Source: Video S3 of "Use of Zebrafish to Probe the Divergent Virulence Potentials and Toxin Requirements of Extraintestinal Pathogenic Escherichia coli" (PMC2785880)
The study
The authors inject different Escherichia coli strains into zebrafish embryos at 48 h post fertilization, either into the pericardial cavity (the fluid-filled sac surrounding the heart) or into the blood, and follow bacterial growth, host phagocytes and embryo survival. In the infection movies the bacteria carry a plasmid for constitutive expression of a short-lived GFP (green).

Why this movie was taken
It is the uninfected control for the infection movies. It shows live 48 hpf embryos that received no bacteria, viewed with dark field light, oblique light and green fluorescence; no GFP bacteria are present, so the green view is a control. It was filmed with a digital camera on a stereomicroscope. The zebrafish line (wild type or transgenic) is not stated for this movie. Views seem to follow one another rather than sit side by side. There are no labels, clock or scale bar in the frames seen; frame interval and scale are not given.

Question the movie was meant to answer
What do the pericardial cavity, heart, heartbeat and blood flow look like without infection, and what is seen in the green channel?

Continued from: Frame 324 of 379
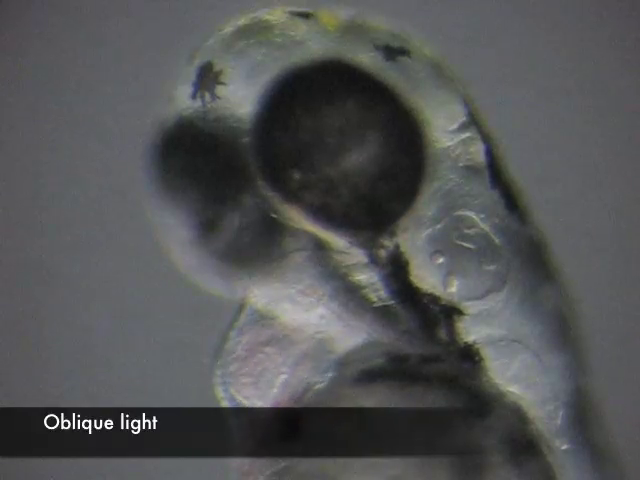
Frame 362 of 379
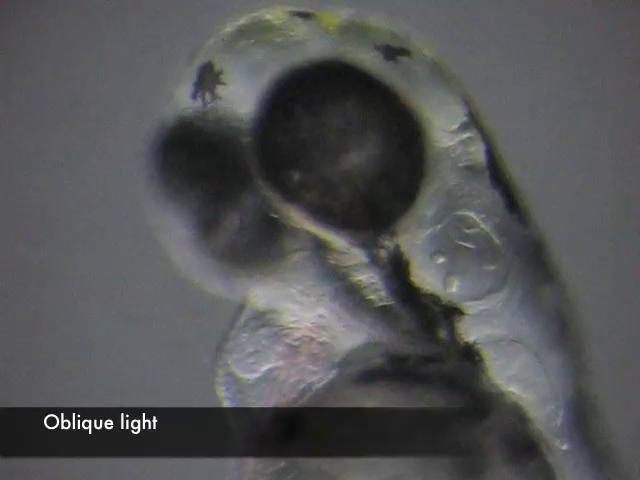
The heart keeps up its alternating beat, and successive frames show the order of a cycle. The ventricle empties to a small, grey, sharply bordered shape while blood tint collects in the atrium. Tint then lies in both chambers, spreading from a broad atrial patch toward the still small ventricle. Within about three frames the ventricle is large and pink and the atrium grey, and afterwards the ventricle empties again over about twice that time. It fills twice here, 15 frames apart, each time in the same order. Blood probably enters as the ventricle relaxes and the atrium contracts, and the short filling phase fits a quick atrial squeeze. The grey, shrunken ventricle probably retains few red cells, which fits effective ejection, though the outflow tract is unresolved.

Yellow persists on the dorsal head long after the GFP view ended, so it is pigment in the skin. It supports yellow xanthophores as the source of the dorsal signal. The pericardial cavity remains unswollen.

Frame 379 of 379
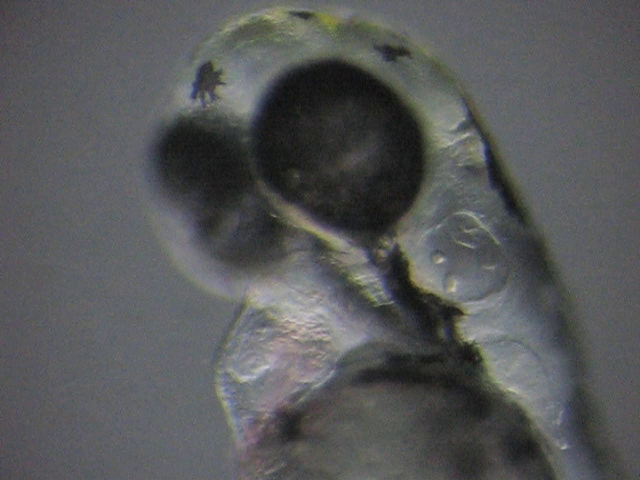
The heart completes one full beat, again in a clear order. The atrium starts full of blood beside a small, grey ventricle. Blood tint then spreads across both chambers, and the ventricle becomes large and pink as the atrium clears, probably because atrial contraction fills the relaxed ventricle. Next, the ventricle pales and shrinks while tint returns behind it, reaching full strength at the yolk border several frames before it does in the atrium, as expected if venous blood refills it. By the end, the atrium is full again and the ventricle small, close to the starting phase.

This gradual sequence supports flow from yolk to atrium to ventricle. The ventricle fills in three or four frames and empties in about six, out of a beat of about 15, so filling is the quicker step. Atrial refilling starts as soon as the ventricle begins to empty, so the atrium has most of the beat in which to collect venous blood. Valves and outflow remain unresolved.

As the caption clears, blood tint along the front of the yolk joins the atrial side, fitting the common cardinal vein. The pericardial cavity ends clear and unswollen.

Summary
The heart of this uninfected 48 h embryo takes venous blood from the yolk surface into the atrium and passes it to the ventricle, beating regularly inside a fluid-filled, thin-walled pericardial cavity. In dark field (by frame 75 to about 178), blood tint alternates between the side near the yolk and the front chamber every 15 frames or so, while a band along the yolk, probably a common cardinal vein, keeps its blood through successive beats. In the GFP view (about 180–274), the heart and cavity show no discrete source, and the dorsal head and yolk are the brightest tissues. The beat is hidden to the eye there, but persists as a faint opposite flicker of the two chambers with the same spacing, probably because blood and walls modulate stray light.

Oblique light (275–379) reveals the chambers best. The front chamber, very probably the ventricle, fills in about three frames as the atrium clears, then shrinks over about six as blood gathers behind it. This order repeats in every beat seen, for example between frames 362 and 379, and probably reflects atrial contraction filling a relaxed ventricle, which then ejects. The cavity stays clear and unswollen throughout.

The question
The movie answers most of this. Without infection, the pericardial cavity is clear, smooth-walled and unswollen (frames 75, 280, 379), with no visible cell build-up. The heart beats with atrium and ventricle alternating and a steady spacing of 14 to 16 frames between fillings (78–168 and 291–368). With no frame interval given, this is not a firm rate; at 30 frames per second it would be about two beats per second, slightly below the 137 per minute reported at this age [PMC13262856]. Blood flow is inferred from shifting tint and the yolk vein; individual cells, valves and outflow are unresolved, though the order of filling supports flow from yolk to atrium to ventricle.

In the GFP view, fully shown at 218 and 256, no discrete source appears in the heart or cavity. Weak signal marks the dorsal head and yolk, while background reaches similar levels outside the embryo and is mostly neutral in colour. In the companion infection movie, by contrast, GFP bacteria fill the cavity with plain signal already at 0–6 h after injection. A few faint bacteria could still be missed, and one embryo cannot show normal variation.

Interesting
1. The dorsal head signal at frame 256 overlaps skin that carries yellow pigment in oblique light (280, 379) and is brighter than the fluid beside it. Xanthophore pteridines could produce it and be mistaken for bacterial GFP. I am moderately confident; scattered light is the main alternative, since the background outside the embryo has a similar tinge. Emission spectra, or imaging mutants lacking xanthophores or pteridines, would test this.

2. The eyes and the pigmented tracts behind them stay darker than background in the GFP view, largely as silhouettes against stray light, so melanin probably absorbs light and could hide bacteria beneath it. I am fairly confident about absorption, less about its effect on detection. Known numbers of fluorescent beads or bacteria could be compared in pigmented and *tyrosinase*-mutant embryos.

3. The pericardial wall barely changes shape while the chambers alternate; in dark field (80–167) its front edge shifts with the beat by less than 1% of the cavity's width. Opposite chamber volume changes, with fluid moving between them, could explain this and might mix injected bacteria through the cavity. Confidence is moderate for volume balancing and low for mixing. High-speed light-sheet imaging of labelled chambers, with tracer beads in the cavity and hearts stopped reversibly, would test both.

